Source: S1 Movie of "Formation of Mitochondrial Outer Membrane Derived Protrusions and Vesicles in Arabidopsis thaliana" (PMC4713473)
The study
Earlier live imaging of plant mitochondria mostly followed the matrix or inner membrane, so the behaviour of the outer membrane was little known. The authors image the outer membrane and the matrix simultaneously in living Arabidopsis thaliana (Columbia-0) epidermal cells.

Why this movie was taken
It is a live recording at high time resolution of mitochondria in a leaf epidermal cell of a transgenic plant carrying two markers; no special treatment is stated for it. Green is ELM1-GFP, expressed from the ELM1 promoter, a fission factor fusion used to mark the mitochondrial outer membrane. Red is Mt-RFP, a mitochondrial matrix marker. Yellow is where the two overlap. There is a single merged panel, taken by variable incidence angle fluorescence microscopy (VIAFM) at 10 frames per second and playing in real time. The printed clock is in seconds, from 00.0 to 16.0. Scale bar 1 µm.

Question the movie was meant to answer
How do the outer membrane and the matrix of a plant mitochondrion behave relative to each other over several seconds?

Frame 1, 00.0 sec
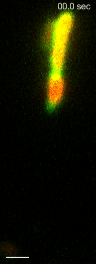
A plant mitochondrion is a matrix compartment enclosed by an inner membrane, with a separate outer membrane around it. Mt-RFP fills the matrix, while ELM1-GFP sits on the cytosolic face of the outer membrane, where ELM1 is known to recruit the dynamin-related DRP3 proteins for fission. In Arabidopsis epidermal cells, myosins moving on actin carry mitochondria through a thin layer of cytoplasm, so these organelles are often pulled and bent. The two envelope membranes normally lie only nanometres apart, too close to resolve here, so the markers should coincide unless the outer membrane departs from the matrix. The movie tests whether it does.

At the start, what looks like one mitochondrion about 4 µm long is already uneven along its length. Its longer segment carries both markers strongly. At a narrow neck Mt-RFP drops relative to ELM1-GFP, suggesting the matrix is thinned or interrupted while outer membrane still bridges it. The shorter segment beyond is rich in matrix but carries only a little over half as much ELM1-GFP, and a faint ELM1-GFP cap extends a few tenths of a micrometre past its matrix, possibly the base of an outer-membrane protrusion. The neck could be a fission site or a stretched region; the abrupt fall in ELM1-GFP across it would also fit two mitochondria touching end to end. One frame cannot tell. A dimmer mitochondrion, probably deeper, lies alongside the longer segment.

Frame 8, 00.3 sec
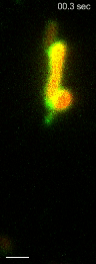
The mitochondrion is folding: its longer segment slides lengthwise into the matrix-rich segment, which yields sideways. The trailing end advances about 1.3 µm in 0.3 s, roughly 4 µm/s, while the matrix-rich body shifts only about half a micrometre, rounds up and comes to lie beside the other segment's leading end. The dim neighbour hardly moves, so this is real transport, at a speed compatible with myosin XI motors on actin, though neither is labelled here.

The ELM1-GFP cap is now a process about 0.6 µm long with almost no Mt-RFP, too long for channel misalignment to explain. The matrix-rich body has swung away, yet the process still points ahead from near the bend. This weakens my earlier idea that it caps the shorter segment; it may belong to the longer segment's outer membrane. The matrix-poor neck is no longer distinct and no separation is visible, so fission is unsupported. The matrix-rich body could even be a second mitochondrion pressed against the first.

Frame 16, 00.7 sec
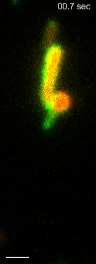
The outer membrane keeps extending without matrix while the mitochondrion itself nearly stalls. The longer segment's trailing end advances only about 0.15 µm in 0.4 s, roughly a tenth of its earlier speed, as the segment straightens and tilts against the barely shifted matrix-rich body. Whatever drove the rapid folding has probably eased or met resistance.

The ELM1-GFP process meanwhile pushes its tip forward about 0.2 µm, slightly more than the body moves, and becomes fuller and brighter along its length, still with no clear Mt-RFP. More outer membrane has probably fed into it, although a shift toward the illuminated layer could also brighten it. A pull on its tip by myosin or another organelle is possible, but neither is labelled.

Along the longer segment's flank, an ELM1-GFP-rich patch shifts from near the trailing end to mid-length. This could be an ELM1 cluster or slack outer membrane travelling toward the bend; slight channel offset may exaggerate the one-sided rim. No separation is visible.

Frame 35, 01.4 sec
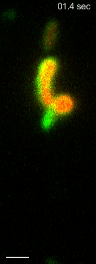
Outer-membrane material appears to be moving from the bend into the matrix-free process. ELM1-GFP first gathers at the base of the process while the outer part stays thin. From about 1.1 s the signal spreads outward, and by 1.4 s the process is brighter and thicker, brightest toward its tip. Meanwhile Mt-RFP comes to dominate at the bend, so local transfer explains this better than the whole process moving into the illuminated layer. Membrane may be flowing in, or ELM1 alone may be redistributing along it. Mt-RFP does not follow, so the matrix is excluded or held back.

The tip hardly advances, arguing against a continuing net forward pull, though it could be tethered. After about 1.0 s the longer segment's trailing end moves again, by about 0.5 µm, and the segment bows as if compressed against the bend. The dim neighbour stays behind, confirming it is separate. The flank patch fluctuates in position, so my suggestion of steady travel toward the bend is not supported.

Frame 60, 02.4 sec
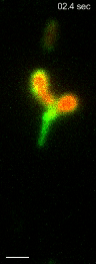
The outer membrane is being drawn out into a thin, matrix-free tubule. After little net movement, the tip of the process advances about 0.75 µm in 1 s, fastest between about 1.8 and 2.2 s at roughly 1 µm/s. From about 1.9 s, ELM1-GFP gathers in a swelling at the base while the outer part narrows and dims, as expected if a pull on the tip stretches existing membrane. Myosin is a candidate, unseen here. This signal moving back to the base revises my picture of one-way filling: membrane or ELM1 apparently shifts both ways along the process.

The matrix still does not enter. Mt-RFP weakens between the longer segment's tapered end and the round body, while ELM1-GFP bridges them at the base of the tubule. A shared outer membrane around nearly separated matrices would fit, but so would two touching mitochondria; fission is not shown. The longer segment slides toward the junction by about 0.5 µm and shortens, with ELM1-GFP falling relative to Mt-RFP in its body at the end, so it may be supplying membrane.

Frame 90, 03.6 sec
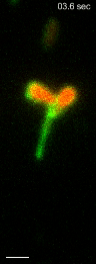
The tubule of outer membrane keeps growing, probably fed partly by membrane stored at its base, and a little matrix now follows it part of the way. Its tip advances about 0.6 µm in 1.2 s, fastest just before 3.0 s at roughly 1 µm/s and more slowly afterward. Meanwhile the ELM1-GFP swelling at the base shrinks and the signal evens out along the shaft, as if a reservoir were being drawn down, although ELM1 could redistribute without membrane flow. From about 3 s a faint thread of Mt-RFP, roughly a tenth as bright as the bodies or less, reaches about 1 µm into the base of the shaft and ends distinctly; the outer 1.3 µm stays free of it. Inner membrane is therefore probably drawn into the base as a thin extension, while the outer membrane runs on alone beyond.

The matrix-containing bodies do not follow the tip. The longer segment pivots about the junction, its free end swinging roughly 0.7 µm sideways, while the round body shifts slightly backward and elongates. Both now taper into the ELM1-GFP-rich tubule base, which strengthens the case for a shared outer membrane, though close contact remains possible. Such independent motion suggests the tip is pulled or held separately, by an unlabelled partner. The bulk matrices draw closer without clearly fusing, and nothing separates.

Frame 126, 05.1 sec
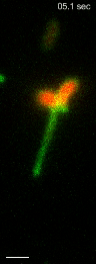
The tubule lengthens to about 3 µm, and its outer membrane is probably being supplied by the longer segment. The tip advances about 0.75 µm in 1.5 s, slowly at first and fastest after 4.5 s. The faint Mt-RFP thread in its base lengthens too, to about 1.4 µm, while the outer 1.6 µm still shows none, so matrix follows the outer membrane but lags behind its tip. ELM1-GFP swells again beside the base until about 4.3 s, then shrinks, so my one-way drawdown of a reservoir was too simple: the base apparently refills.

The longer segment meanwhile loses the ELM1-GFP cap at its free end and shortens and rounds up toward the junction, consistent with slack outer membrane moving to the base, though tilting out of the illuminated layer could contribute. The other body stretches thin by 4.8 s, then recoils, showing its matrix is deformable. The bulk matrices touch or overlap without clear fusion.

A small ELM1-GFP particle lacking Mt-RFP passes the tubule. It is seen on the far side of the bodies at 4.2 s, against the opposite flank of the shaft at 4.5 s, and then moves away at several µm/s, while the shaft stays intact. It probably only crosses behind or in front, so it need not have been shed here.

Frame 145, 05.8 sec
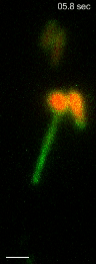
The matrix-rich body that had stretched thin now slides past its partner, while the tubule stays with the former longer segment. That segment has contracted into a compact, round body, or has tilted to be seen nearly end-on. The other, elongated body first swings upright, then after 5.5 s moves in the tubule's direction by about half a micrometre, near 2 µm/s. An ELM1-GFP cap that had sat beside the tubule base travels with it and now leads its tip about 1 µm from the tubule, a second small patch of outer membrane ahead of the matrix.

The round body's attachment to the tubule fits my view that the longer segment supplied it, although some of the ELM1-GFP beside the base was, at least by now, the elongated body's own cap. The bodies still meet through a narrow, dimmer bridge, so a shared outer membrane and simple contact both remain possible.

The tubule lengthens slowly, its tip advancing about 0.3 µm, while ELM1-GFP thins near the base. A faint Mt-RFP thread can be followed from the round body about 1.5 µm into the shaft, with none beyond. A dim mitochondrion also sweeps in the same direction as the elongated body at several µm/s, suggesting local actin-based transport or streaming drives the slide.

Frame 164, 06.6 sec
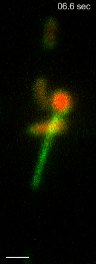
The two matrix-containing bodies come apart, while the tubule stays with the rounder one. Mt-RFP fades first from the bridge between them, leaving a thin ELM1-GFP strand that stretches and is no longer distinct by about 6.3 s. Loss of the matrix link before the outer-membrane link fits late fission of a shared outer membrane, but two adhering mitochondria peeling apart could look similar, and a tether too faint to detect may persist.

From about 6.2 s the elongated body swings round through roughly a right angle and moves about 1.5 µm in 0.4 s, near 4 µm/s, ending across the tubule. The strong overlap of markers there is most simply this body lying over or under the tubule. It is separate from the faint Mt-RFP thread, which lies in the base of the shaft before the body arrives, is about 1.5 µm long, and still shows for a short way beyond the crossing; the outer half of the shaft shows none.

The tip advances only about 0.2 µm, and the outer shaft stays straight, as expected if it is held between the round body and an anchored tip. A dim mitochondrion also arrives beside the round body at several µm/s, then slows sharply, so transport here is local and intermittent.

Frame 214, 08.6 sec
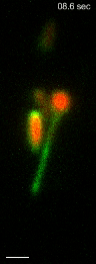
The elongated mitochondrion breaks contact with the tubule and moves off as a separate organelle, leaving the tubule on the round body. It pivots on the tubule base until about 7.6 s, and by about 8 s a clear gap separates them. The tubule is unbroken where the two crossed, which supports my reading of that overlap as one organelle lying over the other.

The elongated body first drifts back past the tubule base at about 1 µm/s, then reverses and slides toward the tubule tip at nearly 2 µm/s. Such a reversal suggests a change of actin track or motor engagement, both unlabelled. Its own thin ELM1-GFP extension, now at the rear, shortens into a bright, broad cap by 8.3 s, as if slack outer membrane recoiled, though tilting could contribute.

The tubule gains only about 0.3 µm, reaching roughly 3.7 µm, while the round body barely moves. The added length lies mainly in the outer, matrix-free part, now over 2 µm; the Mt-RFP thread in the base does not lengthen and ends about 1.5 µm from the body at 7.9 s, as if the matrix resists being drawn farther. ELM1-GFP is dimmer along this thread than in the shaft beyond it. The dim mitochondrion beside the base adds more Mt-RFP there later by overlap.

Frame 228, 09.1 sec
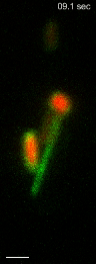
Transport now carries two mitochondria past the tubule while the tubule and its round parent body stay put. The elongated mitochondrion slides toward the tubule tip by almost 1 µm, speeding up from about 1 to over 2.5 µm/s, ending with its leading end against or very near the shaft. The dim mitochondrion beside the base glides the same way. Shared streaming or parallel actin tracks would explain this; the stationary tip fits an anchor, though the tip's partner remains unseen.

The tubule stops lengthening. ELM1-GFP rises and broadens along its dim base half, especially after 8.9 s. Protein or membrane could be spreading from the round body or outer shaft, but the base rising into the illuminated layer, or the dim mitochondrion's outer membrane overlapping it, could look similar. That overlap also hides the fine Mt-RFP thread in the base for now; the outer shaft still shows no matrix of its own.

On the elongated mitochondrion, the bright rear ELM1-GFP cap dims within about 0.2 s, leaving a more even rim around the matrix. Slack membrane may have relaxed, although tilting remains possible.

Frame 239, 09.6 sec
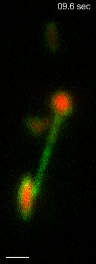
The elongated mitochondrion runs along the outer half of the tubule and passes its tip, covering about 2 µm in 0.5 s, roughly 4 µm/s, so it is still speeding up. The tubule and round body hardly shift. Close contact therefore transmits little drag, and the tubule tip is neither carried along nor clearly extended. The tubule may lie parallel to an actin track the mitochondrion is using, while its own tip stays held; neither track nor anchor is labelled. The Mt-RFP seen along the outer shaft travels with the passing organelle and leaves no matrix behind.

The dim mitochondrion no longer follows: its outer end swings away from the tubule while its other end stays near the base. This weakens my idea of shared streaming and favours separate motor engagement or a local tether. As it swings clear, the tubule base looks narrower, so much of the earlier broadening there was probably overlap rather than incoming membrane. A faint Mt-RFP thread of the tubule's own becomes visible again in the base.

ELM1-GFP again extends slightly beyond the elongated mitochondrion's matrix at its trailing end, so its outer membrane may be loosely fitted there too.

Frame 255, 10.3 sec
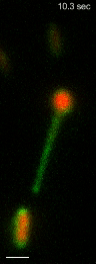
The tubule is now free of both neighbouring mitochondria, and it is plainly two-part: a base that holds a thin thread of matrix and an outer part made of outer membrane alone. With nothing overlapping, faint Mt-RFP runs about 1.4 µm from the round body into the shaft and stops distinctly, leaving the outer 2.4 µm without it. ELM1-GFP is not stronger along the thread, so leakage between the markers does not explain it. Inner membrane has probably been drawn only part of the way in. The whole tubule keeps its form, about 3.7 µm long and straight.

The elongated mitochondrion clears the tip by about 9.8 s at over 3 µm/s, then slows and almost stalls after 10.1 s, leaving a gap. It is therefore not the tip's anchor; any holding partner, such as ER or cytoskeleton, must be unlabelled. The tip instead retreats by 0.1–0.2 µm after 9.9 s as the round body shifts slightly the same way, suggesting the hold yields a little or the tubule is stiff enough to move with its parent.

The dim mitochondrion straightens, leaves the base and speeds away in the opposite direction, peaking near 8 µm/s. Opposed movements this close argue against one shared stream and favour separate actin tracks. The base is narrow once it leaves, confirming that the earlier broadening was mostly overlap.

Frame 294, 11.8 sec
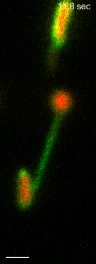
The tubule keeps its tip nearly still while transport brings the elongated mitochondrion back to it. That organelle drifts away by 0.2–0.3 µm until about 10.6 s, then reverses, runs back about 1 µm by 11.0 s (roughly 4 µm/s at its fastest) and slows, ending flank to flank with the tubule tip. Since myosin XI motors are known to move one way along actin, reversal probably means switching to an oppositely oriented filament, or a pull by streaming; neither is labelled.

The tubule stays straight at about its former length, and the end of its matrix thread does not shift, so this contact neither drags nor extends it visibly. Overlap now blurs the tip, and fusion is not shown. The elongated mitochondrion's ELM1-GFP cap stays at the same end, now leading, so it is not simply membrane trailing behind through drag.

Beyond the round body, a bright mitochondrion arrives after 11.5 s at roughly 6 µm/s. A previously still dim one shifts ahead of it by about 0.7 µm, pushed or carried by the same flow, while the round body remains in place.

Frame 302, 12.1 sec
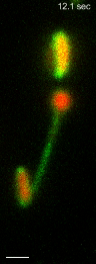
Long-range transport brings the bright, double-labelled mitochondrion to within about 0.5 µm of the round body, on the side opposite the tubule. It covers about 1.4 µm in 0.3 s, slowing from roughly 5 to 4 µm/s, while the dim mitochondrion ahead stays nearly still and is overtaken side by side. This weakens my suggestion that the two were carried by one flow and favours separate motor engagement or depth.

ELM1-GFP leads the arriving mitochondrion's matrix by a few tenths of a micrometre, and this cap sharpens into a small cone by 12.1 s. Its outer membrane may also be loose or drawn forward, although tilting could reshape it.

The round body does not move, yet the tubule's base shifts steadily sideways by about 0.2 µm, so the previously straight shaft bows slightly near the base. The tubule is therefore flexible, perhaps slackened or nudged by cytoplasmic flow. The outer shaft remains visibly matrix-free, its tip still beside the elongated mitochondrion, which only tilts slightly.

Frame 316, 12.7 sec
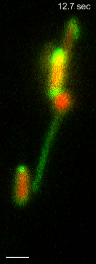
Transport brakes as the bright mitochondrion meets the tubule's parent. It approaches at roughly 2 µm/s, slows, and by 12.6 s its ELM1-GFP-rich leading end has slipped alongside the round body, which yields less than 0.1 µm. Obstruction or docking could slow it, but neither contact nor fusion is proven. A thinner double-labelled mitochondrion follows the same line at about 2–3 µm/s, consistent with a shared actin track, while the dim neighbour stays behind.

As the bright mitochondrion slows, ELM1-GFP becomes strongest at its rear and falls relative to Mt-RFP along its front half. Slack outer membrane or ELM1 may have shifted rearward, although tilting in the illumination could also do this.

At the tubule's far end, the elongated mitochondrion rotates slightly and a narrow gap opens, exposing an intact tip. The earlier contact therefore left no visible fusion. The tip hardly moves while the shaft bows gently near its base, so it is flexible and probably not under strong tension. Its length is about as before, and its thin matrix thread still stops in the base half.

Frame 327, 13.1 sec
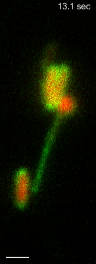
Transport is packing mitochondria against the tubule's parent. The thinner one accelerates to about 5 µm/s, covering nearly 2 µm in 0.4 s, and slides between the bright mitochondrion and the line above the round body. It slows near the end, when their rear ends are level. The bright one advances only about 0.6 µm, mostly before 12.9 s, then almost stalls. Obstruction by the round body could stop both, though docking is possible. The ELM1-GFP-rich line between their matrices and the notch between their rear ends suggest two closely pressed outer membranes, not fusion.

The round body now yields by about 0.2 µm, mainly sideways, probably pushed. The tubule's base does not clearly follow, so it leaves nearer the body's edge, while the tip stays nearly still and the shaft remains intact. Faint Mt-RFP is still confined to the base of the shaft, so pressure on the parent does not visibly drive more matrix into it.

The bright mitochondrion's rear ELM1-GFP cap fades within about 0.2 s into a more even rim. Such caps are transient, fitting mobile slack membrane or ELM1, although its overall dimming suggests a depth change contributes.

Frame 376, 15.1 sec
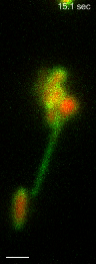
Mitochondria now crowd tightly around the tubule's parent, yet the tubule keeps its form. By 13.4 s, a dim matrix-containing end has slid past the round body and lies beside the tubule base. It probably belongs to the thinner mitochondrion or one beneath the cluster, since the overlap hides where it connects. The ELM1-GFP broadening there is therefore best read as overlapping outer membranes. From 13.8 s, the cluster's rear end bends into a distinct arm, and the dim neighbour drifts in alongside by about 14.4 s. This resembles a small traffic jam; neither docking nor fusion is shown.

The round body and tubule tip shift only 0.1–0.2 µm, and the shaft stays about 3.7 µm long. Its own faint Mt-RFP thread runs beside the intruding end and stops a little beyond it, leaving the outer shaft, well over 2 µm, free of matrix.

The elongated mitochondrion almost rests until 14.8 s, then slides lengthwise away by about 0.7 µm, at over 2 µm/s. The tip does not follow, again showing that this neighbour is not its anchor. A trailing ELM1-GFP cap stays with the departing mitochondrion.

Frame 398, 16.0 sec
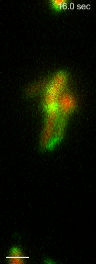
The tubule breaks within its matrix-free outer part, releasing a piece of outer membrane while its parent keeps its matrix. The shaft is still intact at 15.3 s. One frame later, at 15.4 s, a faint ELM1-GFP fragment about 1 µm long, without Mt-RFP, lies around the former tip, separated by a gap of about 0.7 µm from a stump of roughly 2.6 µm. Fragment and stump together nearly equal the old length, so the break lies about 1 µm from the tip, well beyond the end of the matrix thread. The fragment then leaves at about 8 µm/s, slowing to about 5 µm/s.

The stump shortens to about 1.6 µm by 15.7 s, thickens, and bends at its end, where ELM1-GFP gathers, as expected if stretched membrane recoils and goes slack. The collapse is mostly in the matrix-free part, which folds down over the end of the matrix thread. So my view that tension was weak does not hold at the break. A sudden pull on the tip could tear the tubule; scission by DRP3, which ELM1 recruits, is possible but unlabelled.

Mt-RFP in the stump persists and becomes broader and brighter, traceable to the round body and separate from a dim mitochondrion sliding alongside. The round body's own Mt-RFP falls by about a fifth. Matrix may be spreading into the widened stump, though depth and overlap could contribute. The fragment moves off beside the departing elongated mitochondrion, so an unseen link or shared track is possible.

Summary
In this leaf epidermal cell, mitochondria are moved in bursts of up to several µm/s, as expected of actomyosin transport, while outer membrane extends beyond the matrix. At 0–0.3 s two matrix-rich bodies fold together and an ELM1-GFP process emerges near their junction. Between 1.4 and 5.1 s it lengthens in bouts to about 3 µm, while ELM1-GFP shifts along it and gathers at or beside its base. From about 3 s a faint, thin thread of Mt-RFP follows into the base, reaching about 1.5 µm, but never the outer part. The bodies part at about 6.3 s, by late fission or by loss of contact; the tubule stays with the round one, which is the former longer, ELM1-rich segment. From 8.6 to 15.3 s it holds at about 3.7 µm, the outer 2.4 µm without matrix, although mitochondria pass its tip and later crowd its parent. At 15.4 s it breaks about 1 µm from its tip: a matrix-free fragment leaves, and the stump shortens, thickens and bends like recoiling membrane. The pulling partner, the source of membrane and the cause of the break remain unseen.

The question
The movie answers clearly that the two compartments can separate: outer membrane extends, persists, breaks and recoils well beyond the end of the matrix, while most of the matrix stays in the body. It also shows that they are not wholly independent. At 10–11 s, with no neighbour overlapping, a faint matrix thread fills the base of the tubule and stops distinctly. The outer membrane thus leads and the matrix lags. In COS-7 cells, pulling force likewise decouples the two membranes and draws out tubule segments without matrix, which detach as vesicles (PMC10998583). How this happens here is answered only partly. ELM1-GFP reports a protein on the outer membrane, so its redistribution need not be membrane flow. Inner membrane is unlabelled and could reach farther than the detectable matrix. One untreated cell cannot show how common this is, or whether the ELM1 fusion promotes it.

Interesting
First, the released fragment could deliver outer membrane and its proteins elsewhere, or be debris. I am confident it separated from the matrix-free part, but unsure whether by scission or tearing. In COS-7 cells such force-induced breaks involve DRP1, and the fragments recruit Parkin and LC3B (PMC10998583). Image a second outer-membrane marker and an inner-membrane marker, with tagged DRP3, in wild type and *drp3a drp3b* mutants, and follow the fragments.

Second, the matrix thread stops growing at about 1.5 µm while the outer membrane goes on, and after the break the slack outer membrane collapses onto its end. Something, perhaps inner-membrane stiffness or contacts between the membranes, may limit how far matrix can follow; confidence is moderate, because the thread is dim. An inner-membrane marker and laser cutting at different points would test it.

Third, the tubule tip holds still while the elongated mitochondrion passes at about 4 µm/s (9.6 s), and the shaft recoils after breaking. This suggests an unseen tether; confidence is moderate, because a stiff tubule could also stay put. Label ER and actin, depolymerise actin or use myosin XI mutants.

